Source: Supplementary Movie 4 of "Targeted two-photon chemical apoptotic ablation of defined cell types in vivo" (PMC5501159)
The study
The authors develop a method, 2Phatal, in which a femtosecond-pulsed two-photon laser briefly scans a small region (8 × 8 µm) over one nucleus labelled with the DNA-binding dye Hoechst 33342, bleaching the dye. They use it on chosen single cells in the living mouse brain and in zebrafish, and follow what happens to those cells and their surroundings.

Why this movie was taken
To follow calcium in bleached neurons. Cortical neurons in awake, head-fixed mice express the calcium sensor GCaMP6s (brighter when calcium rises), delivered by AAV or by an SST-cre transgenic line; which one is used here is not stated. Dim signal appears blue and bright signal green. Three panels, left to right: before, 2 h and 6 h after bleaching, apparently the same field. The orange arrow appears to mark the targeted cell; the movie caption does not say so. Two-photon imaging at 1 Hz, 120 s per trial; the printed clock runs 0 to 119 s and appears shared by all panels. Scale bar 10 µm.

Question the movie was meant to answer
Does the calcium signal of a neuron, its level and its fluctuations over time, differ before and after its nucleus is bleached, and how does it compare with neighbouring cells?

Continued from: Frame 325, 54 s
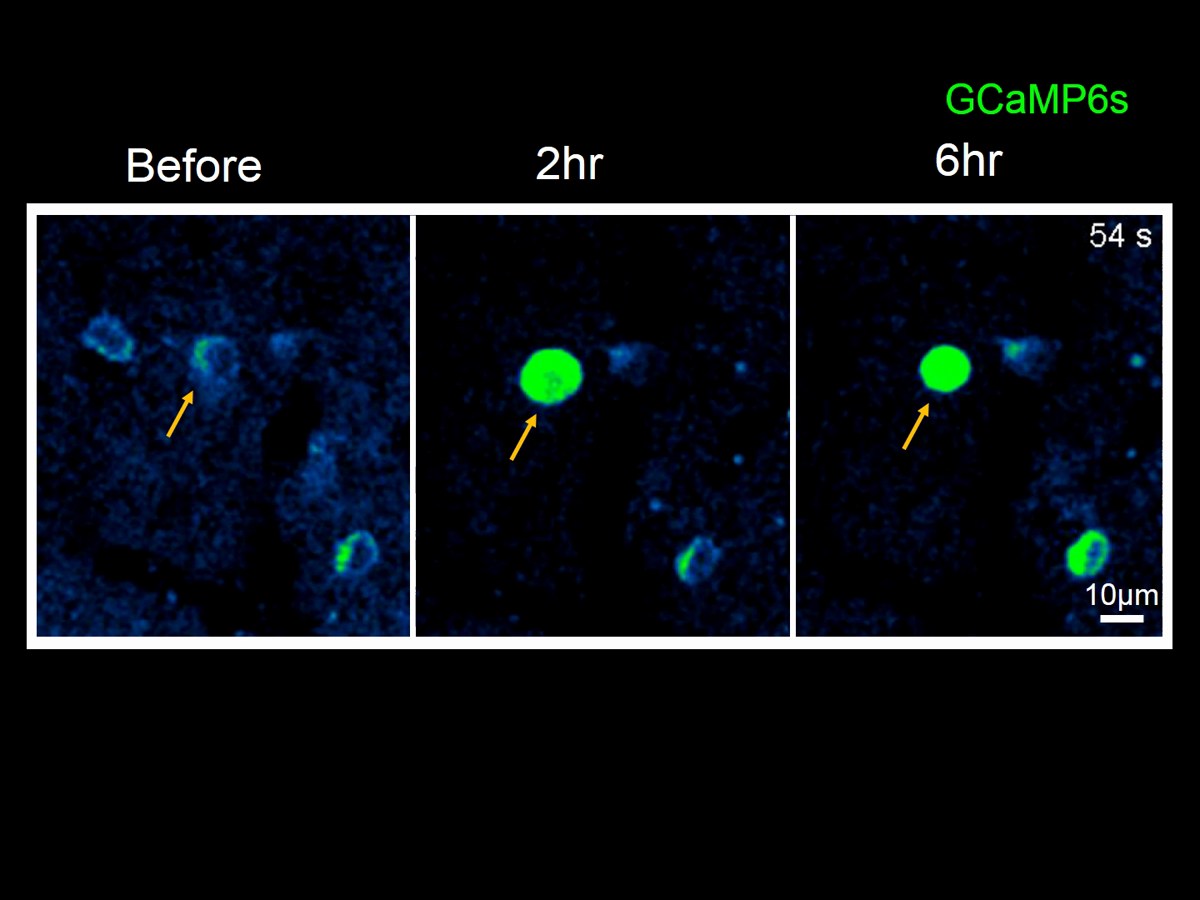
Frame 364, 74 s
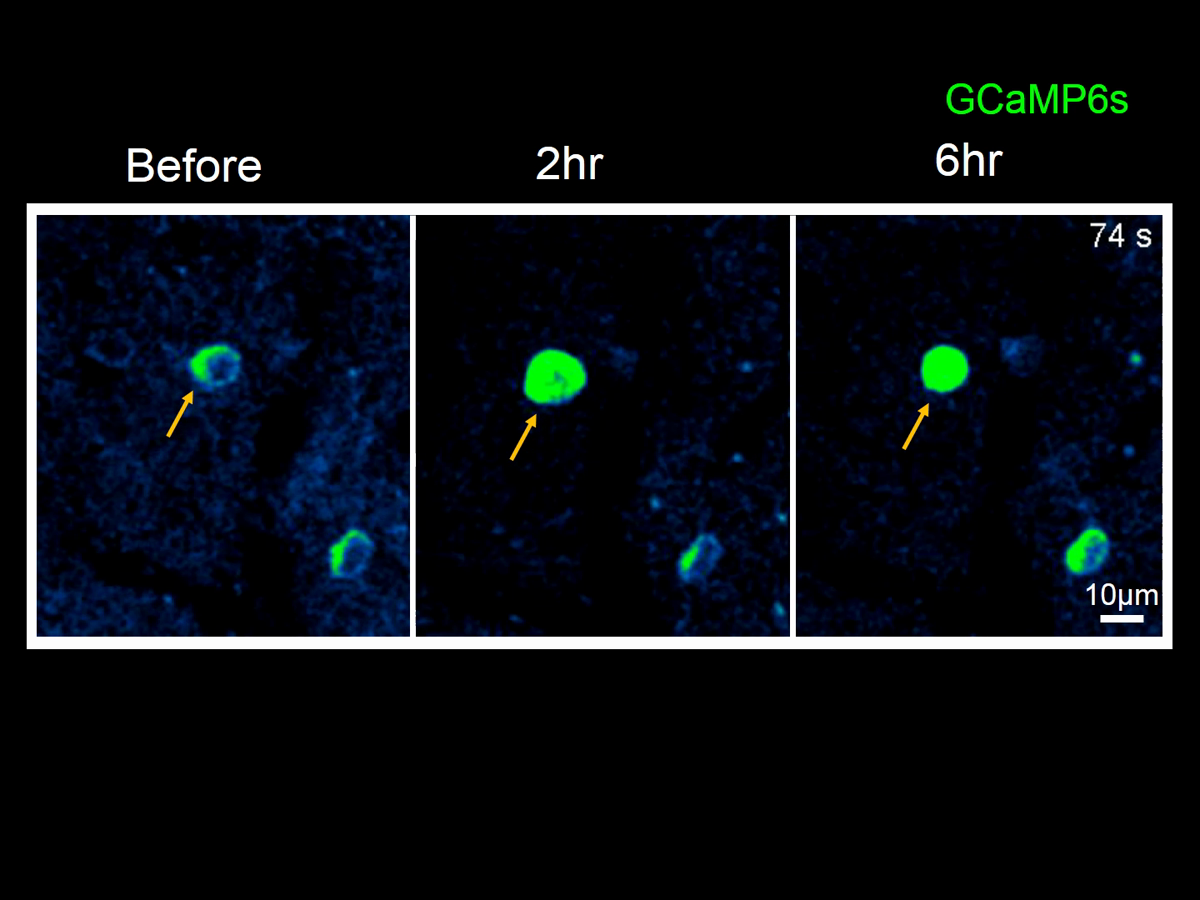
Before bleaching, the target neuron now produces its largest calcium rise so far, a direct standard for what it later loses. Its GCaMP6s ring flares briefly at 63 and 66 s, dims by 68 s, is brilliant at 70 s, falls to about half by 72 s and rises again at 73–74 s, as successive bursts would produce. The across-vessel neuron fires at 59–61 and 63 s, then flares with its nearest neighbour at 70–71 s; by 74 s that neighbour is lost and the across-vessel cell much dimmer. The vessel outline matches that at 67 s, so shared network drive, perhaps from arousal or movement, is likelier than a plane shift. At this peak the target's nucleus stays dark, but the across-vessel soma fills completely for a moment, so strong normal activity can also hide a nucleus.

Untargeted neurons still regulate calcium after bleaching. At 2 h the across-vessel neuron loads from 69 s and stays bright on one side to 74 s while the neuropil remains dim. At 6 h it clears to a faint ring by 65–66 s and refills at 68 s as its neighbour flares, so spreading damage looks unlikely.

The bleached soma stays saturated at both times. At 2 h its outline is briefly distorted at 59–60 s as thin processes appear, probably movement. A larger dim patch inside it at 74 s could be uneven sensor or focus, but is not recovery.

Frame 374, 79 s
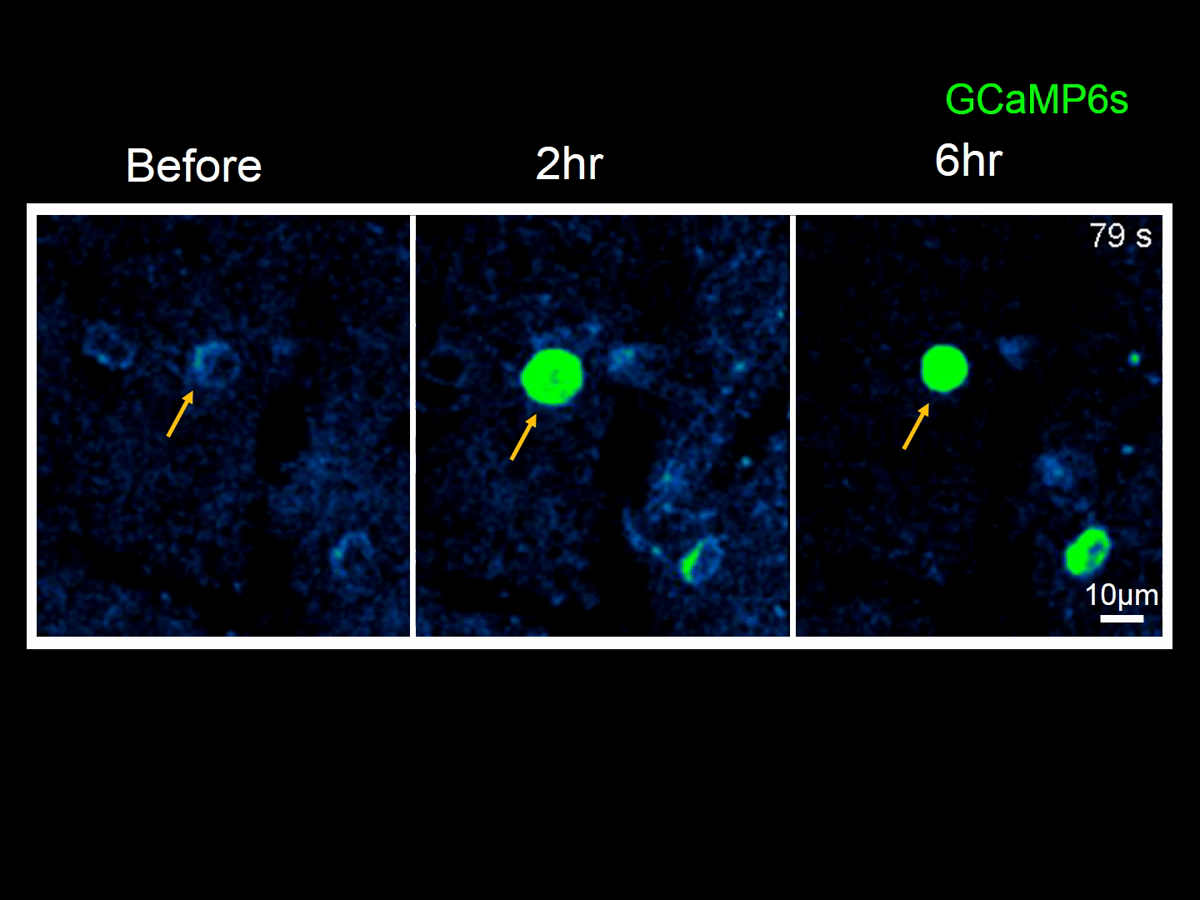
Before bleaching, the target neuron clears the second of its paired calcium loads: its GCaMP6s ring, bright again at 74 s, drops by more than half by 76 s and is weak to 79 s. The neuron across the vessel dims alongside it, so both probably stopped firing and let pumps and stores restore rest. About two seconds is thus enough for this cell to clear most of a load when healthy.

The bleached target shows no such decline at 2 h or 6 h. Its dim patch at 2 h has shrunk by 78 s as the soma outline rounds again, which favours a focus effect over partial recovery.

At 2 h the neuron across the vessel brightens at 75–76 s while the neuropil is dim, then falls back to its usual bright side, so it is probably firing and clearing. From 77 s the vessel-side cell, neuropil and thin processes appear; a sharper vessel edge and a faint ring beside the target suggest a plane shift, perhaps with some activity.

At 6 h three neighbours brighten together at 76 s. One has dimmed markedly by 77 s; the filled one re-exposes its nucleus by 78 s, still clearing calcium.

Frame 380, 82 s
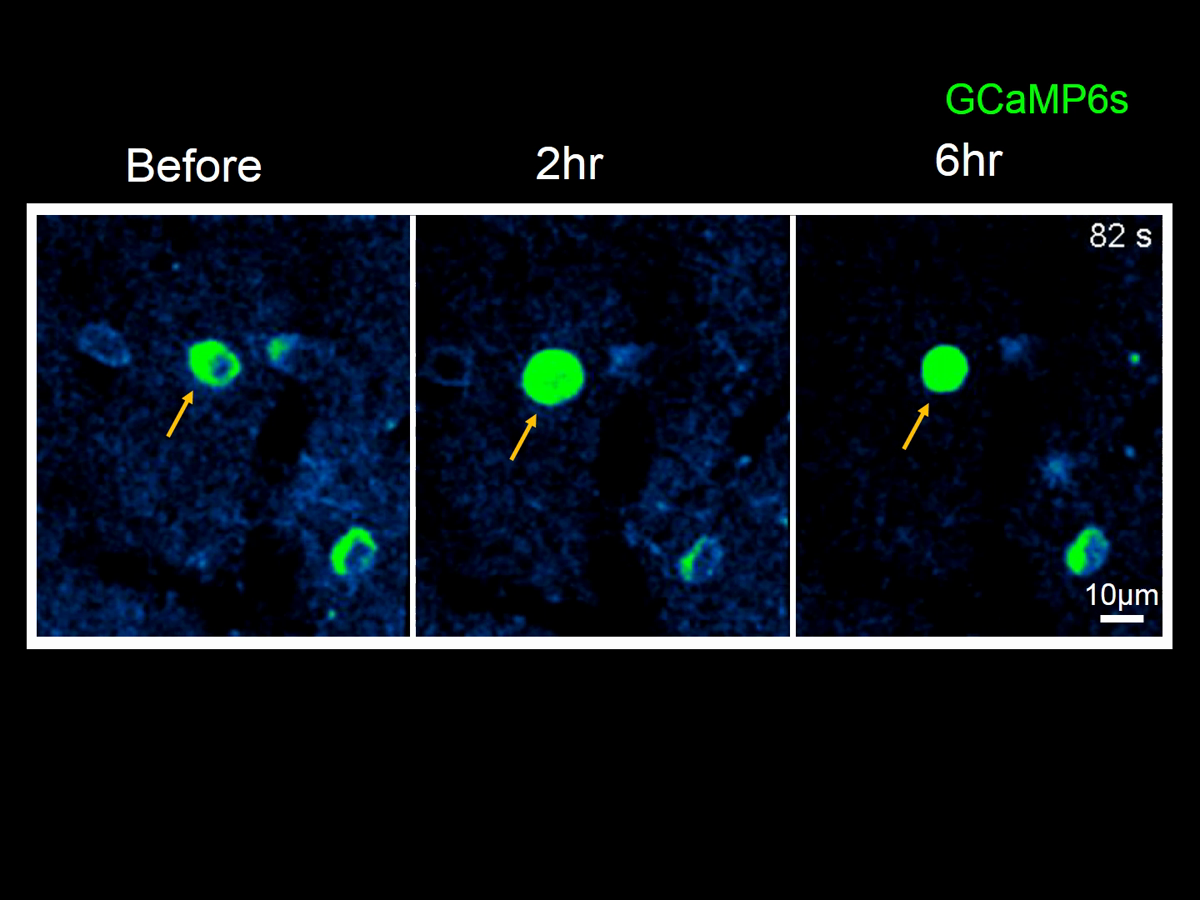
Before bleaching, the target neuron reloads calcium within seconds of clearing its last load, completing a cycle it never shows afterward. Its GCaMP6s ring is weak at 80 s, brightens on its usual side at 81 s and is brilliant around most of the soma by 82 s, probably as a burst of spikes opens calcium channels; this is its strongest rise so far. The neuron across the vessel flares first, bright at 81 s and already slightly weaker at 82 s, when the vessel-side cell's cap lights up. The neuron on the target's other side stays dim. This staggered, selective recruitment favours network-driven firing over movement. The target's nucleus remains dark, though its visible area narrows, perhaps from glare or a small tilt in focus.

The bleached soma stays saturated at 2 h and 6 h, with only flickering dim specks at 2 h. Its neighbours continue to regulate calcium: at 6 h the filled neuron's nucleus is clearer as signal retreats to one side, while another brightens at 80 s and fades. At 2 h, the neuropil fades to 81 s and returns at 82 s with a faint ring on the target's far side, so focus is probably shifting there.

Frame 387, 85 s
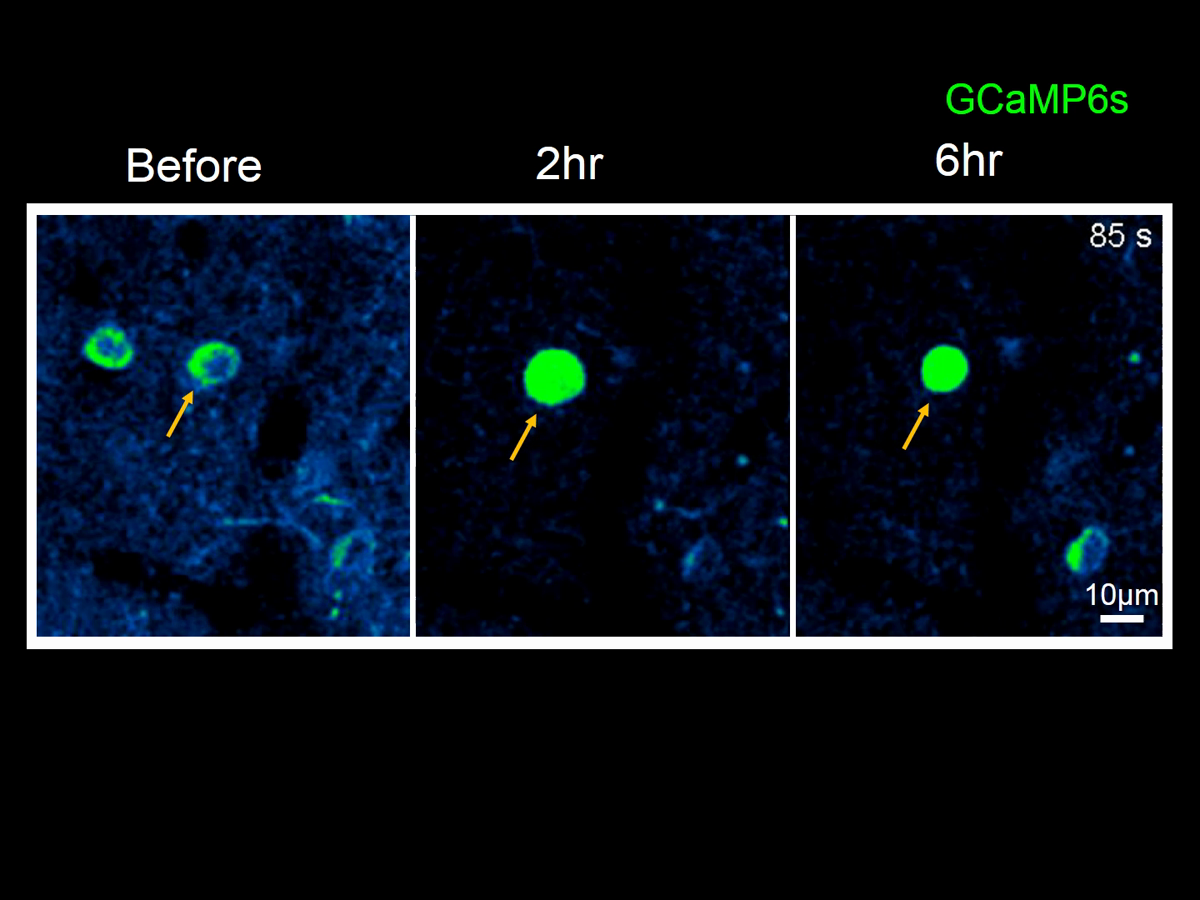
Before bleaching, calcium activity passes to another neuron while the target clears its load. The neuron on the target's far side from the vessel, dim at 82 s, has a brilliant GCaMP6s ring at 83 s and is still bright at 85 s. The target stays bright to 83 s, then dims over 84–85 s and keeps most signal on its usual side, as expected when spiking slows and pumps and stores catch up. The across-vessel neuron and vessel-side cap fade too. Their opposite directions argue against a simple brightness change, but the vessel outline shortens at 83 s as puncta and thin processes appear nearby, so a plane shift probably contributes.

The bleached soma shows no comparable decline at either time; a small dim patch at 2 h at 84 s is gone at 85 s. Around it at 2 h, the across-vessel neuron, vessel-side cell and neuropil all fade by 85 s, which suggests focus change as well as clearance. At 6 h, the formerly filled neuron still holds a one-sided signal beside its dark nucleus, while another neighbour fades.

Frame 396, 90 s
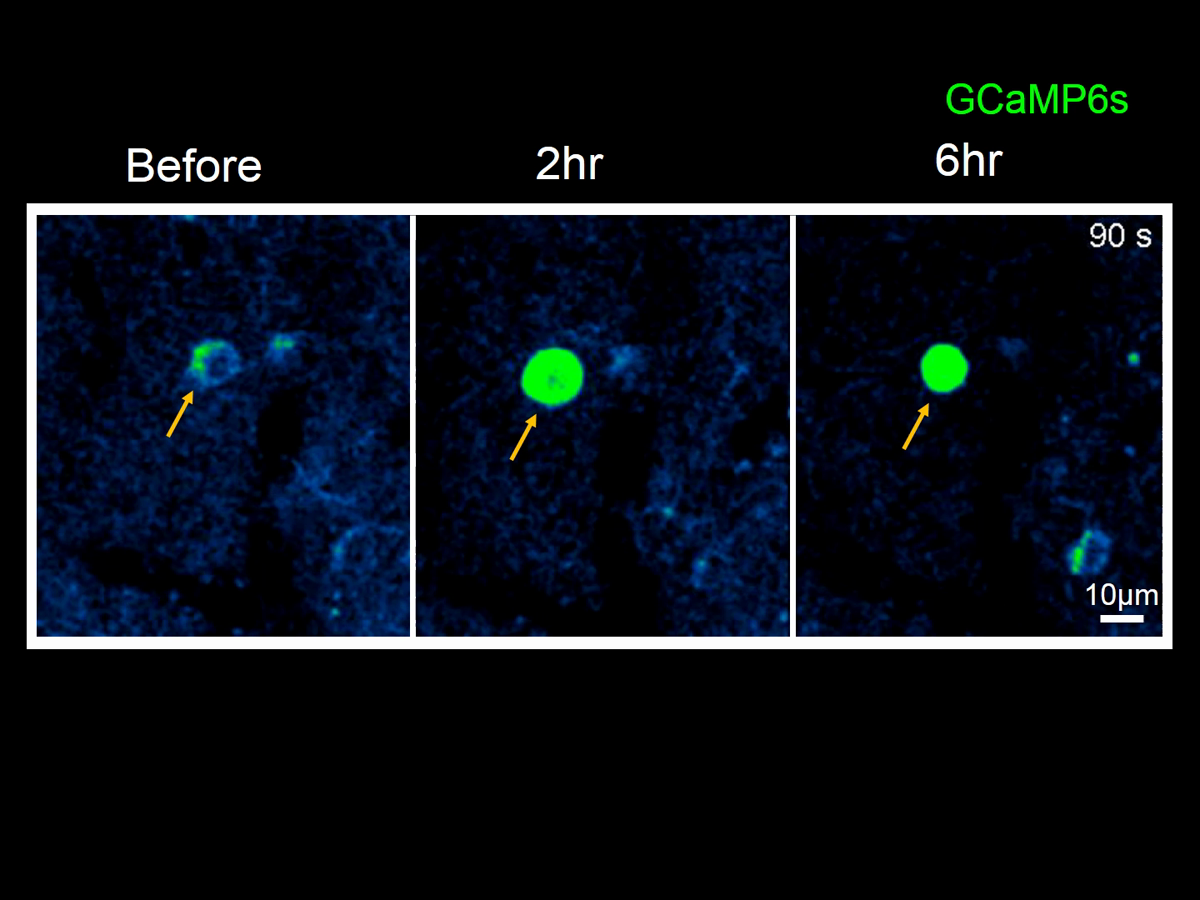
Before bleaching, the target neuron fires again before it has fully cleared its last load. Its GCaMP6s ring retreats to one side at 86 s, surges around most of the soma at 87 s, then declines steadily to a weaker crescent by 90 s, having lost about half its signal. This fast rise and slower fall fits a brief burst of spikes followed by calcium extrusion and uptake into stores.

The neuron on its far side goes the other way, losing about half its signal each second and disappearing by 88–89 s. That pace suits GCaMP6s, whose half-decay averages roughly 0.5–1.8 s in mouse cortex (PMC4177405). A resting ring should remain, though, so it probably also left the plane. The vessel-side cell's cap peaks later, at 89 s, as it does at 2 h; at 6 h it peaks at 87 s.

The bleached soma shows neither surge nor decline at either time. At 2 h its small dim patches persist and move as neuropil appears and the across-vessel neuron is lost at 90 s, suggesting another plane shift. At 6 h the formerly filled neuron slowly loses its one-sided signal, still clearing calcium.

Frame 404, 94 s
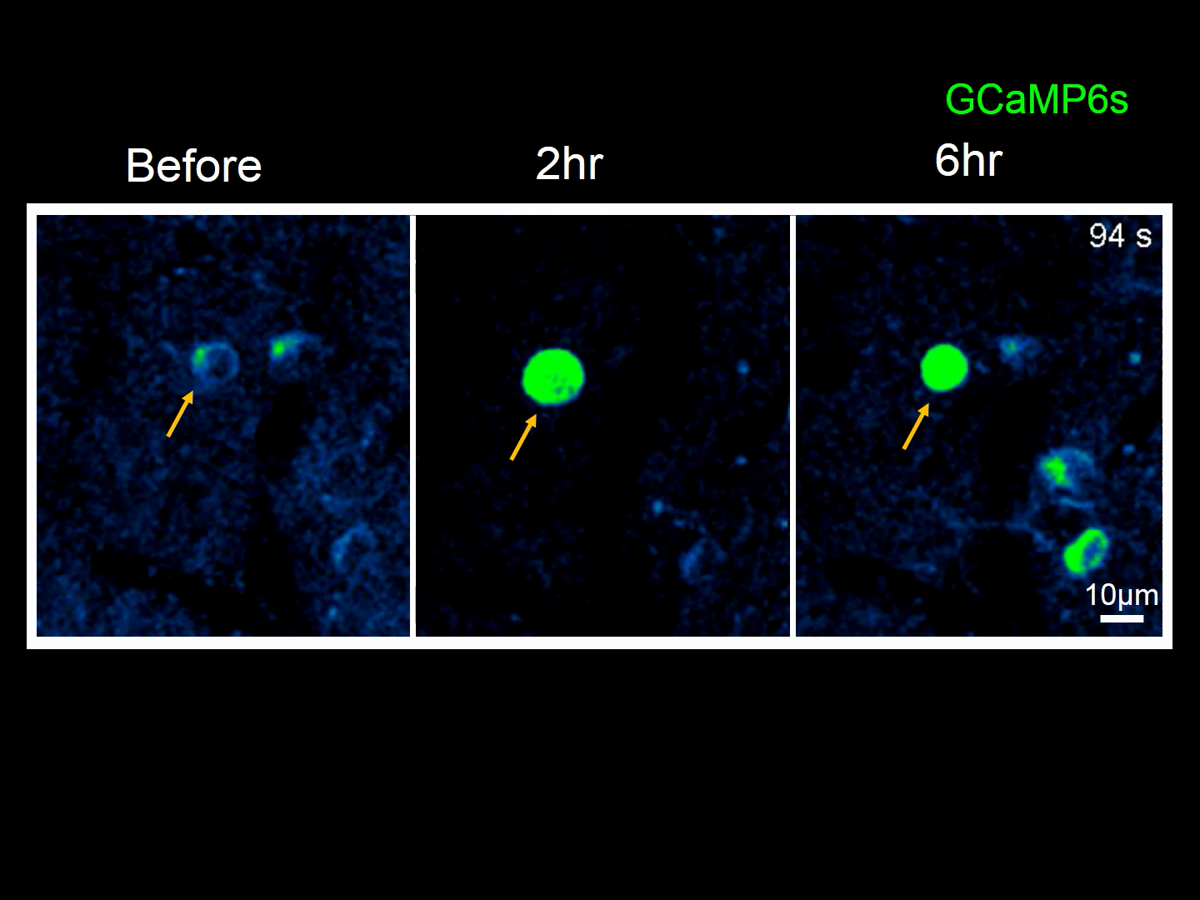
At 6 h, the across-vessel neuron takes up calcium again before finishing its last clearance. Its GCaMP6s signal jumps on its usual side at 91 s and stays high to 94 s around a dark nucleus, as renewed spiking would produce. The vessel-side cell's cap rises at 91–92 s and fades by 93 s, while the neuron between them stays faint until it flares at 94 s. This staggering favours separate firing, although neuropil and a thin branching process also emerge at 94 s, so shared activity or a small plane shift may add to that flare.

Before bleaching, the target keeps clearing calcium, its crescent shrinking to a small patch by 93–94 s as the vessel-side cell's cap lights up.

The bleached soma neither rises nor falls visibly at either time. At 2 h, neuropil and the vessel-side cell vanish while the across-vessel neuron faintly returns, probably another plane shift. Dim patches now cluster near one edge of the target, perhaps exposing uneven sensor or excluded organelles, but most of the soma remains saturated.

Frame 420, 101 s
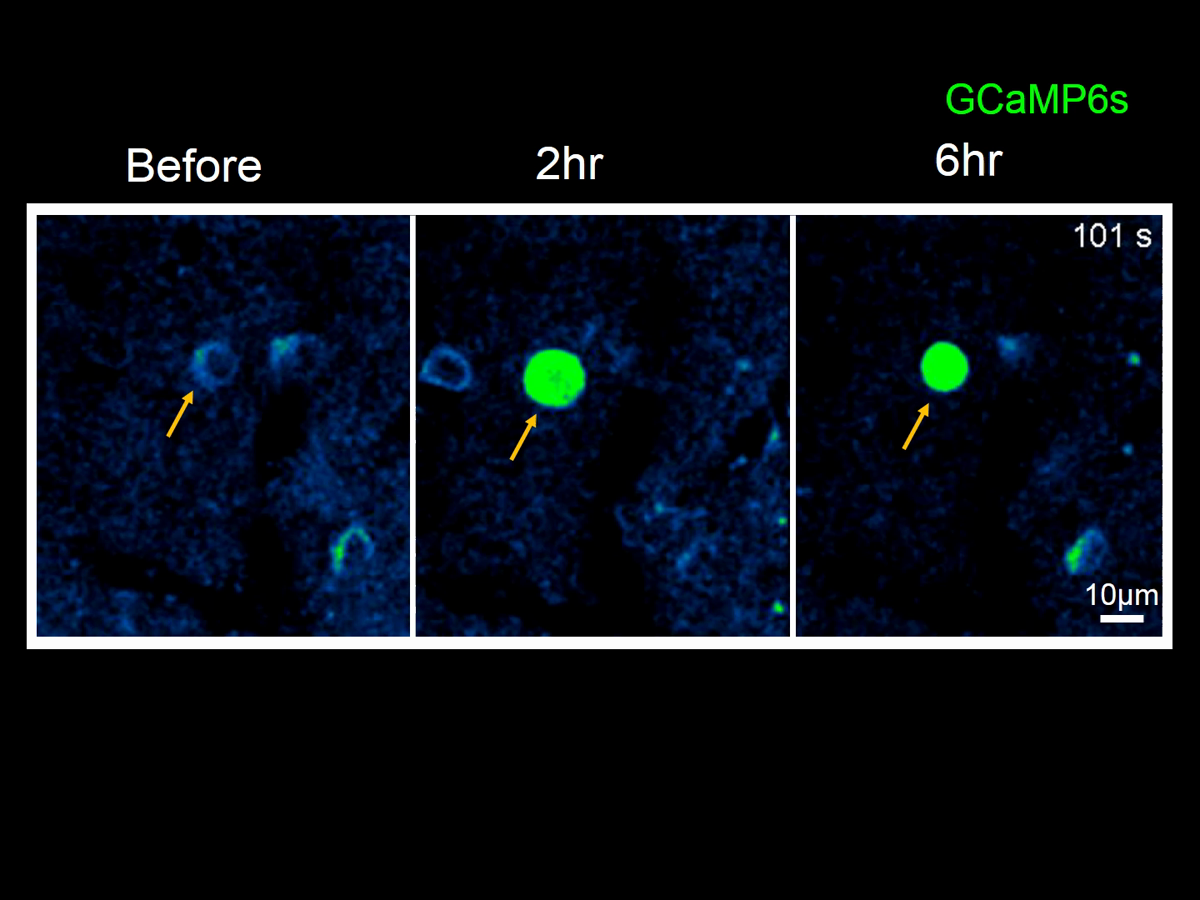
At 2 h, a neuron on the target's far side comes into view again, letting an immediate neighbour be compared with the bleached cell. By 101 s it is a dim GCaMP6s ring around a dark nucleus, so its calcium looks low and its nucleus still excludes sensor, while the soma beside it stays saturated. Neuropil spreads from 98 s as the across-vessel neuron is lost, and the target's outline briefly distorts, so movement probably revealed this neighbour; its appearance does not show that it fired or cleared a load. The target's dim patches gather near its centre as well as its edge, perhaps from a sensor-poor nuclear remnant or organelles; they do not show calcium recovery.

Before bleaching, the target settles close to rest, its one-sided patch fading by 101 s. The vessel-side cell fires instead, its cap peaking at 97–98 s and falling by 100 s, and the across-vessel neuron rises unevenly from 97 s.

At 6 h, the across-vessel neuron dips at 96 s, peaks near 99 s and falls sharply by 101 s. Two other neighbours rise at 99 s and dim with it at 101 s, so shared firing is likely, though movement may add. The target remains saturated there too.

